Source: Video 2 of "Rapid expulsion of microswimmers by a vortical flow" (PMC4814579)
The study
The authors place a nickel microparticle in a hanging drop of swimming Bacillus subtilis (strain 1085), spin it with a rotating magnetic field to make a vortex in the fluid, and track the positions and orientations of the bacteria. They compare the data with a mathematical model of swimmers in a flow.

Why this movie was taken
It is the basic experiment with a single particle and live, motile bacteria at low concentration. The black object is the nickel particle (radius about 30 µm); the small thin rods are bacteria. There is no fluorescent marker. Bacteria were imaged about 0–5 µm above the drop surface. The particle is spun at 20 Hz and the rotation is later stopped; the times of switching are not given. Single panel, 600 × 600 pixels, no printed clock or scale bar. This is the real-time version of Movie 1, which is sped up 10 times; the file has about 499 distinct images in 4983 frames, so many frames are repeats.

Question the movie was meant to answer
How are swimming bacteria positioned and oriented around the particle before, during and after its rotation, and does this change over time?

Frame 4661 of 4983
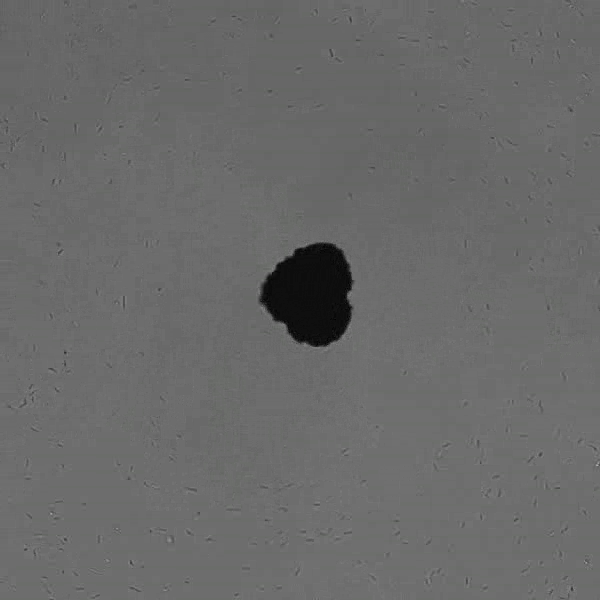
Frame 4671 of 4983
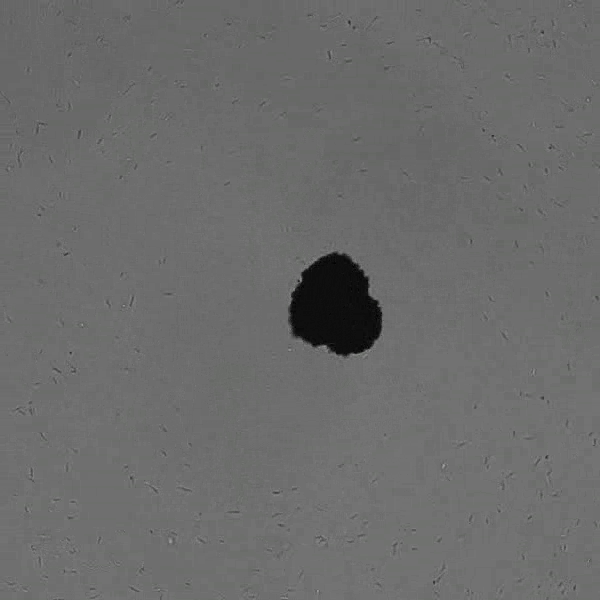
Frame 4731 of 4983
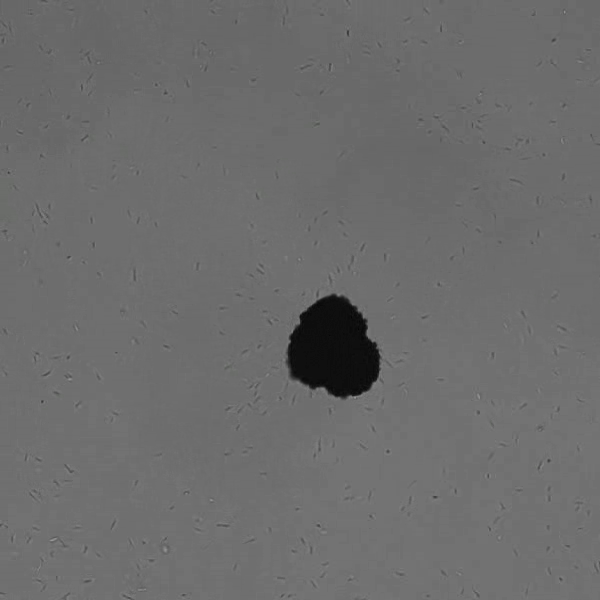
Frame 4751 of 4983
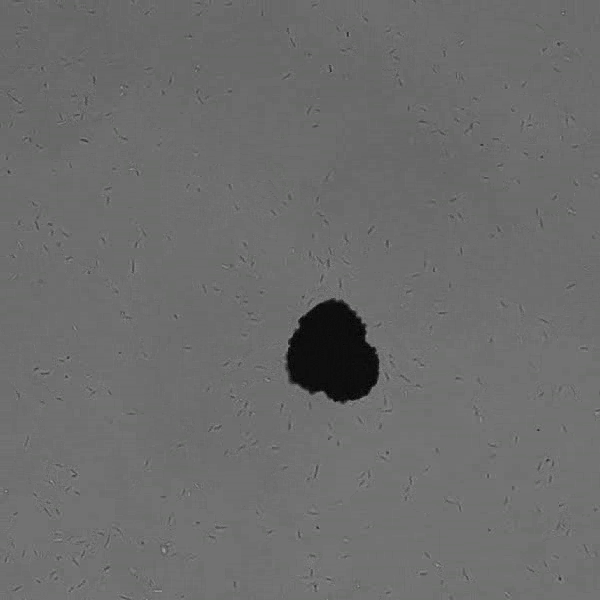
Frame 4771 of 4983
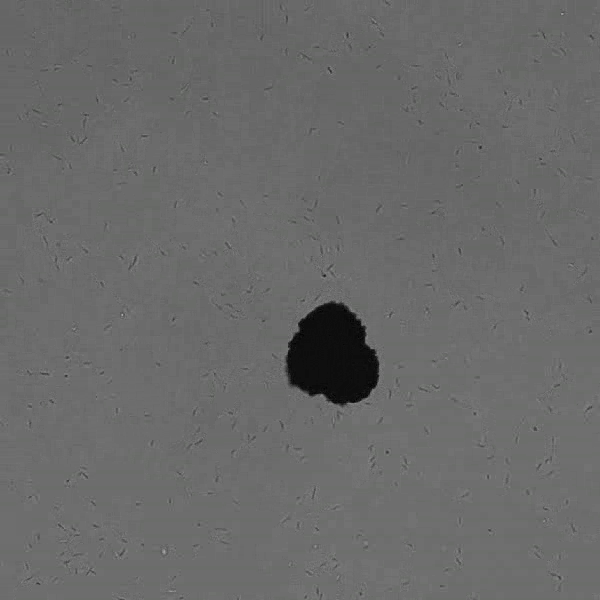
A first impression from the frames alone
Hidden reservoir of live cells bursts out of the particle when rotation stops. Seen: through thousands of frames of spinning, almost no rods lie within one particle diameter of the edge. At 4671 two or three rods touch it, at 4696 dozens crowd the rim, and by 4731–4751 they have spread into a halo. Cells from outside cannot have crossed the still-empty band so fast, so they were on or beneath the opaque particle. The vortex therefore sorts cells two ways, expelling most and holding a hidden minority. Inference: strong near-surface shear turns swimmers into the surface and traps them, or cells are held beneath the particle, perhaps at a stagnation region below its lower pole. The caption of Movie 1 mentions a trapped fraction, so its existence is not new, but the holding site and mechanism are not shown here.

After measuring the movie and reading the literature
Trapped bacteria swim out when spinning particle stops
In one recorded stop, about 60-70 swimming bacteria that had been hidden at or beneath a spinning particle swam out from its edge into the empty ring around it, a release the source paper already describes, counts and pictures.

What could not be tested comes first. There is one stop in one recording. Movie 1 repeats that recording, and Movies 3-6 show no stop in the frames viewed. So there is no second release, no killed-cell release and no other focal depth.

Within that event the sighting is real. Bacteria are spread evenly before spinning; late in the spin the band around the particle is nearly empty. Blur hides some moving cells, but after the flow stops, with sharp rods elsewhere, only 2-6 rods lie within 75 px for three kept images. Then rods appear at the rim and a front passes outward, until 64-77 lie within 100 px, about 56-74 more than just after the stop.

Movie 1 allows single rods to be followed. Of 107 tracks that begin near the particle, 72 begin at its edge, and 58 of those 72 clearly move outward; one moves inward. Two tracks come in from far outside. Against a pure edge origin, 26 of 107 are first seen farther out; some may be broken tracks or cells coming into focus from another depth. All four sides contribute (17, 14, 16, 11), so the reported order of sides is only an early impression.

The first reader's origin is therefore supported; the mechanism is not. Nothing in the pixels tells near-surface shear from a sheltered pocket or a recirculating flow, and cells on top of the particle look the same as cells beneath it.

I tried to find the holding place. The particle shifts by about one radius around the stop, uncovering about half of its old footprint. That area holds 0-2 rods away from the rim, where 70 evenly spread cells would have left more than 30; the same detection finds 4-13 there before spinning. Few visible cells were left behind. But track convergence gives no support for cells being carried along throughout: simulations show the measure is biased, and that model fits worst in one direction. I withdraw that argument; the site remains open.

The source paper reports the finding itself. 'Trapping of bacteria' says the cells are hidden by overlap with the particle, are revealed when rotation stops and swim away. Figure 1c shows it, and Table 1 gives 65-70 at 20 Hz, which my count matches. Figures 2 and 3, Methods and the supplementary text add no holding site or tested mechanism. The nearest other paper opened, PMC9728977, describes swimmers trapped in vortex cores without a solid particle.

Verdict: a true observation, its origin correctly read, already published with this movie.

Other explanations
1. Refill from the outer field: 2 inward crossings against 58 outward rim tracks, no inward front. About 2%.
2. Cells were in the gap all along, hidden by blur: blur is real, but the gap stays empty for 2-3 kept images after the stop. About 2%.
3. Cells come into focus from other depths beside the particle: bright, out-of-focus rods lie near the rim and 26 of 107 tracks begin 40-133 px out. As a minor share likely; as the main source about 3-5%. Cells on the upper half of the particle cannot be told from cells below it.
4. Particle displacement just uncovers residents: against, the uncovered area holds few rods and all sides emit. As main cause about 2%.
5. Codec or splice artefact: Movie 1, a separate encoding, shows the same event. About 1%.

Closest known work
PMC4814579 (opened): same recording, same conclusion, with counts against frequency. Left as new: only release timing, track births and the nearly empty uncovered footprint, all from one event.
PMC9728977 (opened, passages): strong time-periodic flows trap a subset of swimmers in vortex cores. Same: a vortex holds some swimmers. Different: no solid stirrer, no release on stopping.
PMC5082759 (not opened; abstract): near-surface shear promotes reorientation of E. coli; relevant to the proposed mechanism, not a test of it.

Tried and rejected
Track convergence as evidence that cells travelled with the particle: withdrawn. Simulated bias from starting at the rim moves even an old-centre origin to (410,421); the observed point is (408,442), and the carried model misses it by about 30 px in y.
My first crescent count (8-12 rods) included rim detections and an enlarged footprint; redone at several thresholds with a pre-spin control.
Trailing-side explanation of the early asymmetry: plausible from first rods at upper left, but the earliest 11 births (2, 4, 1, 4) do not show it clearly, so not claimed.
The paper's 40%: rods within 202 px of the rim are 277 before and 74-92 just after the stop; 56-74 returning is about 20-27% of those present or 30-40% of those lost. Denominator and depth unclear, so not a test.
Killed-cell movie: rods remain near the particle with a dip at 25-50 px (17 to 8-13 per 10,000 px); no stop, and rim detection is unreliable there.

